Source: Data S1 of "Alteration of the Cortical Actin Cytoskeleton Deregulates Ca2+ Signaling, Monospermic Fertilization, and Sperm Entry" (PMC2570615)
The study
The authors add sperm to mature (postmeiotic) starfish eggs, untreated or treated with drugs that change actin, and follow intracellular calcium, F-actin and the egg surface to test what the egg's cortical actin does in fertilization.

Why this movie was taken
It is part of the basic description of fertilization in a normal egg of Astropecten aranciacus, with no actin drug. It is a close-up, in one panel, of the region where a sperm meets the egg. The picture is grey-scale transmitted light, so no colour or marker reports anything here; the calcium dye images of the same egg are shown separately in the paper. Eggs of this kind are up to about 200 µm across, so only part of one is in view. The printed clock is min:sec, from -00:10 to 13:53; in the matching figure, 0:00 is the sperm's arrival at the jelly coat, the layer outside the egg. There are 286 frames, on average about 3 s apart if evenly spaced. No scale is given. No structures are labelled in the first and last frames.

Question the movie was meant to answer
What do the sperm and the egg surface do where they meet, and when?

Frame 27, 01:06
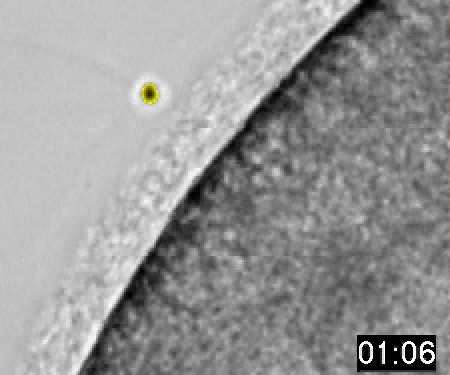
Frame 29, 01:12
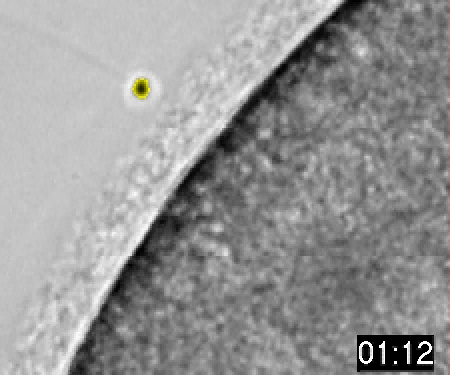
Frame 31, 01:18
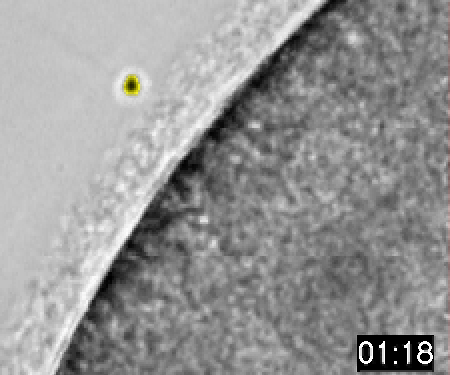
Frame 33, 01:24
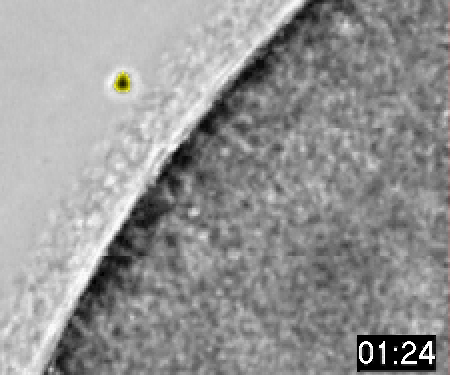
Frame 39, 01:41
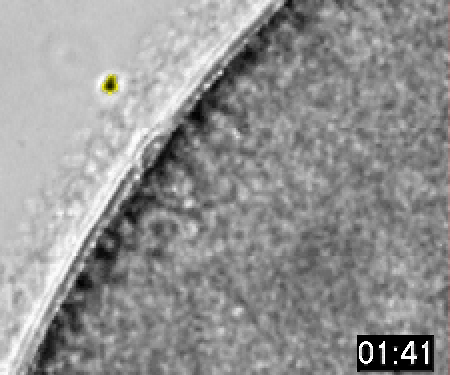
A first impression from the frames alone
Egg responds at a site oblique to the sperm head, which later slides sideways until it faces that site. Seen: the overlaid signal starts at one subsurface spot off to the side of the docked head. The step at 1:18, the dome at 1:41 and the held-out patch from 2:37 all sit at that spot. The head slips sideways until it is opposite the patch by about 3:48. Established: in starfish a thin acrosomal process fuses while the head is still in the jelly. Inference: the process fused at a slant, and its fusion point, not the head's position, sets where the calcium signal and cone arise; a taut tether then re-aligns the head. Alternative: jelly and envelope drift shifted the head, and the match is partly chance in one optical plane.

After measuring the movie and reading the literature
Starfish sperm moves obliquely toward its fusion site
In one filmed starfish egg the calcium signal and the fertilization cone arise about two head-widths to one side of the docked sperm head, and the head then moves through the jelly on a net slanting path towards that spot without ever centring on it.

In starfish, a sperm touching the jelly fires a long thin acrosomal process, and the egg responds when its tip arrives, with the head still far off (read). The first reader proposed that the process fused at a slant and that a taut tether later re-aligned the head. The decisive tests, a labelled process in three dimensions and many eggs, cannot be run here. I found no filament in either movie, and the head's motion phase by phase does not follow the line to the site. What follows rests on one normal egg.

The offset is seen. The calcium overlay begins at 0:27 about 47 px, just over two head-widths, along the surface from the point beneath the head. The first bulge of the surface at 1:09-1:21 and the later held-out patch lie at that coordinate within about 13 px, so a misplaced overlay does not explain it.

Motion relative to the jelly is also seen, with a correction. Egg and jelly shift together by some 80 px towards the sperm. Against the jelly where it started, the head moves 30 px sideways and 80 inward by 3:48. A denser grid shows that jelly in the head's path also moves 6-13 px the same way, partly by spreading and perhaps dragged by the head. A speck in the outer jelly agrees with spreading at first, but exceeds it by about 6 px at frame 48. So roughly half or more of the sideways motion belongs to the head itself. The reader's refutation, equal jelly motion, is not met, but drift contributes.

The head does not slide until it faces the site. Its net direction is 21 degrees against an aim of 23, yet it goes nearly straight in until 1:12, obliquely until 2:02, then mostly inward again. It ends 20-27 px off the patch's centre. Inward motion begins about when calcium rises; sideways motion begins some 40 s later, as the cortex starts to bulge. A pull from the responding egg would fit, but tail propulsion, softened jelly and local flow are untested alternatives.

The one other movie, a heparin-treated egg, repeats the offset and a small oblique approach (17 degrees, aim 18-26), followed by retreat. It has no calcium record, and a second sperm may have made the cone.

The source paper reports activation at a distance and its Figure 1 displays this geometry; the passages read do not describe the offset or path. PMC10000582 describes the process as a tether in labelled oocytes. What is left is a measured single instance of a known mechanism, and the modest idea of a staged approach.

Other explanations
1. Jelly, stage or egg drift moved the head: stage and egg drift excluded. Jelly spreading or local jelly flow explains part: at s=-25 jelly moves -6 to -13 px, against the head's -26 to -31. As the whole cause, about 0.12.
2. Calcium overlay misregistered: against, the transmitted-light bulge and cone agree. 0.05.
3. Another, out-of-plane sperm fused at the site: against, this head's inward motion starts with the signal and it later enters at this patch. 0.07.
4. Straight-down fusion, site displaced by flow: against, offset exists in the first calcium frame. 0.05.
5. Tail propulsion, or softened or flowing jelly, steers the head without a tether: not excluded, fits the near-normal first phase. 0.3-0.35 (against a tether, compatible with slanted contact).
6. Geometry partly out of plane: not excluded; all angles are projections.

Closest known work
Nearest: PMC2570615 (source, opened, passages): same movie, activation at a distance through the acrosomal process. Left as new: the measured sideways offset and net oblique path in this one egg.
PMC7158055 (opened, passages): process tip starts the calcium wave while the head is far away; no angle or offset in passages read. Cites Chambers 1923, which my search did not return and I did not read.
PMC10000582 (opened, passages): labelled process looks like a 'tether' between head and fertilization cone in immature oocytes; no head tracking in passages read.
PMC2990714 (opened, passages): calcium and PIP2 rise at the sperm interaction site with the head outside the jelly; no lateral offset in passages read.
PMC10669828 (opened, passages): process passes openings in the vitelline layer and fuses; no geometry in passages read.

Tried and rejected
Filament search by jelly-registered averages and pre-sperm subtraction (main) and line scans (heparin; z about 3 at best, position changing between windows): no filament. These searches had no positive control, so absence is not evidence against one. Diagonal streaks in rotated strips match a horizontal codec line in raw frames and were discarded. Automated bulge fit failed in frames 33-54. Clear outer-jelly patches tracked poorly (NCC 0.60-0.83) and mostly spread outward; the one at s=-60 moved -14.5 px by frame 40. Heparin head-axis angles too noisy. Sideways re-alignment rejected: the bearing hardly changes (23 to 27 deg).

